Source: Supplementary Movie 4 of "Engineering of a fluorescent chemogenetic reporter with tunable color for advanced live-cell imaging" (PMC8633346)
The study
The authors engineer pFAST, a small protein tag that becomes fluorescent when it binds an added dye, with a colour set by the dye chosen, and test it for imaging in cultured cells, neurons and chicken embryos.

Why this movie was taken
It is part of the tests of pFAST in living tissue alongside other fluorescent proteins. Chick neural tube was electroporated in ovo at embryonic day 2, dissected 24 h later and viewed en face (apical surface towards the objective) on a spinning-disk confocal, with 1 µM HMBR as the dye. Three constructs: H2B-pFAST (histone, marks chromatin), pact-mKO (PACT domain of pericentrin, marks centrosomes) and mb-iRFP670 (membranes). The colour key is not stated; from the frames it is probably green for H2B, red for PACT and blue for membrane. Single panel; expression may vary between cells. Printed clock 0 to 54 min, 28 frames, so about 2 min apart. Scale bar 10 µm.

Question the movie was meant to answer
Where is each of the three markers found in cells of this proliferating tissue, and how do their positions and shapes change over time?

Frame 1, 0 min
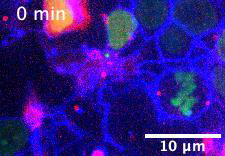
This is the chick neural tube a day after electroporation, a pseudostratified epithelium of neural progenitors viewed from its apical (ventricular) surface. In such epithelia, nuclei shuttle between the basal and apical sides with the cell cycle, interphase centrosomes sit near the apical membrane, and cells round up there to divide, so this view favours catching mitosis. H2B-pFAST, lit by HMBR, reports chromatin; pact-mKO reports the centrosomes that organise spindle poles; mb-iRFP670 outlines each cell. Together they can show whether chromosomes, poles and cell cortex change in step.

One progenitor is already in mitosis: its membrane is rounded, and its H2B signal is condensed into a ragged, elongated mass with no smooth nuclear boundary. Two PACT spots lie on opposite sides of it, about 6–7 µm apart, so the centrosomes have separated and the spindle probably lies roughly parallel to the apical surface. The uneven chromatin edges suggest late prometaphase, with chromosomes still aligning, though a tilted metaphase plate is possible. Neighbours with smooth, diffuse H2B nuclei are in interphase. Their brightness varies widely, and a few cells are intensely labelled, as expected from uneven plasmid uptake. The small isolated H2B-bright dot near the centre could be a chromatin fragment, but one frame cannot settle that.

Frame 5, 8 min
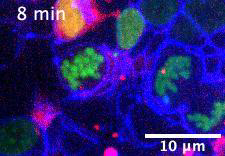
The mitotic progenitor has passed into anaphase. Through 4 min its H2B-marked chromosomes stayed in a ragged plate between two PACT poles; by 6 min the mass had opened up, and by 8 min two chromatin sets lie well apart, so cohesin was probably cleaved around 4–6 min. The set nearer the cell centre trails arms back toward the midzone, as expected when kinetochores lead, and its centrosome sits against its poleward face. The poles moved from about 7 to 10 µm apart, so the spindle itself is elongating. Its axis turned by roughly 40° between 2 and 6 min, and about half of that turn came before the chromatids parted. The membrane draws in between the sets, probably early furrowing. Such a prompt anaphase suggests the first frame was closer to metaphase than I proposed.

A second progenitor appears with already condensed chromosomes, which by 8 min form a clumped, elongated mass typical of prometaphase. Its chromatin profile grew within minutes, but the first cell's rounded outline widened over the same minutes, from about 6 to 8.5 µm by 4 min. A shared shift of the focal plane deeper into both cells is therefore more likely than this one nucleus migrating, and no chromatin gain is needed.

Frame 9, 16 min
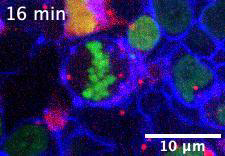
The second progenitor has built its metaphase plate in about 8 min. Its H2B-marked chromosomes opened from a clump into an incomplete ring around a clear centre by 10–12 min, probably wrapped around the forming spindle, and spread across the rounded cell at 14 min. By 16 min they form an edge-on, still ragged plate about 8 µm long, between two PACT poles some 7 µm apart. The plate is still nearer one pole, about 3 µm from it against 4 µm from the other, so congression is not finished. Only one pole was clear before, so the spindle probably also swung into the imaging plane in the last 2 min; congression alone would not reveal the second pole.

In the dividing progenitor, membrane separates the daughters by 10 min, supporting the early furrow. The visible daughter's chromatin stays compact to 12 min. By 14 min its profile is about a third wider in area and a fifth dimmer, and by 16 min it is smooth-edged and fainter still, though indented toward its sister; this is consistent with decondensation and nuclear reassembly. Its PACT spot overlaps the poleward half until 12 min, lies faintly over the middle at 14 and reaches the sister-facing edge at 16 min: either the centrosome moved around the nucleus or the daughter turned. Complete abscission cannot be judged here.

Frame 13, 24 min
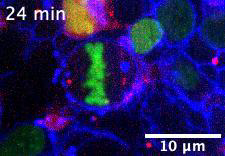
The second progenitor holds in metaphase while its spindle rocks within the apical plane. Its two PACT poles and H2B-marked plate turn together by about 50–55° by 20 min, then swing back almost to their starting angle by 24 min. The return is not quite rigid: by 22 min the plate has come back by some 20° while the pole axis has barely moved, and the poles catch up in the last 2 min. The cell and its neighbours shift together by about 1 µm without turning, so the spindle is turning inside the cell. Dynein at the cortex pulling on astral microtubules is a likely driver, though no motor is labelled here. In mouse cortical progenitors metaphase plates likewise keep changing angle until anaphase, and LGN, which works with NuMA and dynein, is needed for normal cleavage planes in chick too (PMC4112548). Both poles stay visible about 7 µm apart, so the spindle remains planar and has not elongated.

The plate also sheds most of its protruding arms and becomes narrower and straighter, as expected when late chromosomes finish aligning. The chromatids have not separated.

The nucleus beside this cell is the visible daughter of the first division. Its profile shrinks and dims while interphase neighbours keep their H2B brightness, so it is probably leaving the focal plane, perhaps basally. Its PACT spot has probably moved off the chromatin: a spot lies 3–4 µm from the nuclear centre, on the sister-facing side, from 18 to 22 min.

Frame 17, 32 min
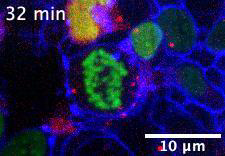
The second progenitor ends a metaphase of at least 14 min with another swing of its spindle, then probably enters anaphase. At 26 min its H2B-marked plate is still straight. By 28–30 min the plate has turned roughly 35–40°. One PACT pole turns at least as far at 28 min but has already swung halfway back by 30, while the other becomes hard to identify; the plate also broadens slightly, suggesting some tilt out of the apical plane.

At 32 min the division axis has returned to within about 10° of its 26-min angle, and the chromatin opens abruptly into an oval. Its two long sides lie about 4 µm apart and face PACT spots nearly 8 µm apart. I favour chromatid sets just separating, with long arms still bridging the ends, because a plate turned face-on should bring the projected poles together. Several PACT specks near the far pole make its identity uncertain, and neighbouring profiles also shift, so a tilted metaphase ring remains possible. The membrane is still rounded, without a furrow.

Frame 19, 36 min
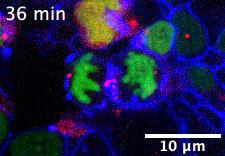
The second progenitor has gone through anaphase and is partitioning its cytoplasm, which settles the ambiguous oval at 32 min as early chromatid separation, not a tilted ring. Most of the movement is done by 34 min: the H2B-marked sets part from about 4 to nearly 8 µm, and the PACT poles from about 8 to 11 µm. The gap between each pole and its chromatin also shrinks, from about 1.5 µm to under 1 µm, so chromatids are being drawn to the poles (anaphase A) while the spindle elongates (anaphase B).

Trailing arms form a comb at 34 min, then merge into thick lobes by 36 min as separation slows, probably reflecting late-anaphase chromosome compaction. Membrane already lies between the sets at 34 min and forms a continuous band about 2 µm wide by 36 min, consistent with a furrow ingressing perpendicular to the apical surface within 4 min of chromatid separation; both daughters remain in this plane, as expected for planar division. Complete closure is not established.

PACT-channel specks lie in this midzone. Since both poles are accounted for, they are probably reporter aggregates or vesicles rather than centrosomes.

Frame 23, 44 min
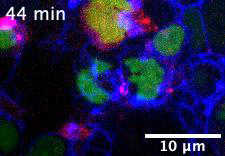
The second progenitor passes from anaphase into telophase: its chromosomes and poles move apart a little longer, then the two daughters settle back against each other. The H2B-marked sets reach their widest spacing at 38 min, with centres nearly 9 µm apart and PACT poles about 12 µm apart. From 40 min the sets approach again, to about 7 µm by 44 min, probably as the spindle disassembles and the daughters relax. The chromosome arms fuse into curved, blunt-lobed masses that open toward the sister, an early step toward compact nuclei. H2B dims by about a fifth, more than in bright interphase neighbours, so bleaching alone does not explain it; but the profiles do not enlarge or gain smooth outlines, so decondensation is not yet clear.

Membrane patches overlap the chromatin at changing sites from 38 min. They may be vesicles, overlying membrane or early envelope membrane, but no continuous rim shows. The membrane between the daughters stays a broad, irregular zone 2–3 µm wide, so how far the furrow has closed cannot be read, and abscission cannot be judged. PACT specks gather in this zone, overlapping membrane, which favours vesicles or midbody-associated material. One daughter's pole is lost after 38 min and the other's after 40; a spot beyond the second daughter at 44 min may be its centrosome, now farther from the chromatin.

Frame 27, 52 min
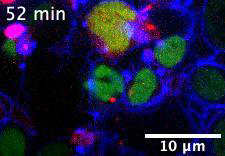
The two daughters are rebuilding interphase-like nuclei, about 18–20 min after anaphase began. Their H2B-marked lobes close around the sister-facing hollows: one daughter curls into a near-ring by 50 min and keeps a dark cleft, while the other shows as a smooth oval by 52 min. That oval's profile also shrinks by a third from 48 min, so the section may be passing through a part of the nucleus without the notch. The rounding outlines are compatible with envelopes forming around the chromatin, but no envelope marker is present. H2B has not clearly dimmed further, so substantial decondensation is still unproven. The nuclei also come closer, with centres from about 7 to 5 µm apart, and the membrane between them narrows to about 1.5 µm, so the daughters are now closely partitioned.

Two PACT spots leave the partition: one moves to the edge of one nucleus by 50 min, and the other sits in the second nucleus's hollow from 46 min, fading by 52. The outer spot at 44 min does not persist. In zebrafish and human cells, centrosomes do move toward the cytokinetic bridge at this stage (PMC8933627), so these could be relocated centrosomes. However, they follow on from the midzone specks, which were already present while both poles were still on the far sides, so their identity stays open. Abscission is unresolved.

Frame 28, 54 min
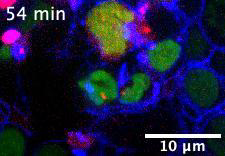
The two daughters are still reshaping their nuclei about 22 min after anaphase onset, and they have not yet reached the smooth outlines of interphase neighbours. The daughter that looked like a filled oval at 52 min again has a deep, sister-facing notch, while its sister keeps its internal cleft. The notched profile also loses about a quarter of its area in these 2 min, and surrounding nuclei and membranes change profile too, so this is probably a different optical section through a curved nucleus, not chromatin reopening. Envelope sealing cannot be judged from these outlines. The first division's visible daughter was already smooth-edged 8–10 min after its anaphase, so these nuclei are either rounding more slowly or cut at a less favourable level.

A PACT spot stays with each nucleus: one now overlaps the chromatin, probably lying above or below it, and the other reappears at the sister-facing tip. Their persistence beside the nuclei fits centrosomes, but their earlier position in the midzone keeps aggregates or vesicles possible. The membrane between the daughters shows as a thin partition, with nuclear centres still about 5 µm apart, so cytoplasmic separation is advanced, but abscission remains unproven.

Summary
The chick neural tube renews its progenitors by mitosis at the apical surface, where cells round up and usually divide in the epithelial plane. Two divisions show this. The first progenitor, nearly aligned at 0 min, separates its chromatids by 6–8 min; membrane divides the daughters by 10 min, and the visible nucleus is smooth-edged by 14–16 min before it fades from the plane. The second carries condensed chromosomes by 8 min, arranges them in an incomplete ring at 10–12 min and forms a plate between two centrosomes by 16 min. Its spindle swings back and forth until chromatids begin parting at 32 min. Chromosomes then approach the poles while the spindle lengthens from about 8 to 12 µm by 38 min, and the cell furrows by 34–36 min. The daughters then settle together, from nearly 9 to about 5 µm between nuclear centres, and by 54 min two hollowed nuclei face each other across a thin membrane. Cohesin cleavage, motor forces and envelope assembly are inferred, not labelled; abscission is not shown.

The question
The movie answers this clearly through anaphase and partly afterward. H2B-pFAST marks chromatin: smooth interphase nuclei, a ragged plate (0, 16 min), separating chromatid sets (32–36 min) and curved daughter nuclei (44–54 min). PACT marks small spots: one per visible pole, flanking the plate at 0 and 16 min and moving apart in anaphase. In the first division one is followed across the daughter nucleus to its sister-facing side. In the second, the distal poles are lost after 38–40 min, and the spots later seen beside the nuclei follow on from midzone specks. The membrane marker outlines neighbours, rounds around mitotic cells, then lies between the daughters, as a broad zone until 44 min and a thin partition afterward. Extra PACT specks, focus changes and a single optical section leave late centrosome routes and cytoplasmic closure uncertain. The colour assignment is inferred, but these structures support it strongly.

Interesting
The metaphase spindle turns by about 50°, returns by 24 min, and the plate swings by 35–40° and back again around anaphase onset. A metaphase plate in the paper's Supplementary Movie 3 also changes angle by tens of degrees between frames, and mouse cortical progenitors do the same (PMC4112548), so this is probably not peculiar to one cell. It may be searching for its orientation under uneven cortical pulling. I am confident of the turning but not its cause; tracking poles in 3D with dynein or LGN perturbed would test it.

In both divisions, PACT spots appear on the sister-facing side of nuclei after telophase. In the first, the spot can be followed from the poleward half across the nucleus, and probably 3–4 µm beyond its centre. Centrosomes may relocate toward the new junction, as in zebrafish and human cells (PMC8933627), perhaps to rebuild cilia, or daughters may rotate. Confidence is moderate for the first division and low for the second, because its spots trace back to specks already in the midzone while both poles were still distal. Faster z-stacks with centriole and cilium markers would decide.

Second-division nuclei keep sister-facing hollows about 22 min after anaphase onset, whereas daughter nuclei in Supplementary Movie 3 become smooth ovals within about 16 min; membrane-marker patches overlap the chromatin. The hollows could reflect chromosome arms curving around the pole or internal membrane moulding the nucleus. The shape is fairly certain, although the section through it changes; the cause is speculative, and imaging lamin or envelope markers in 3D would test it.

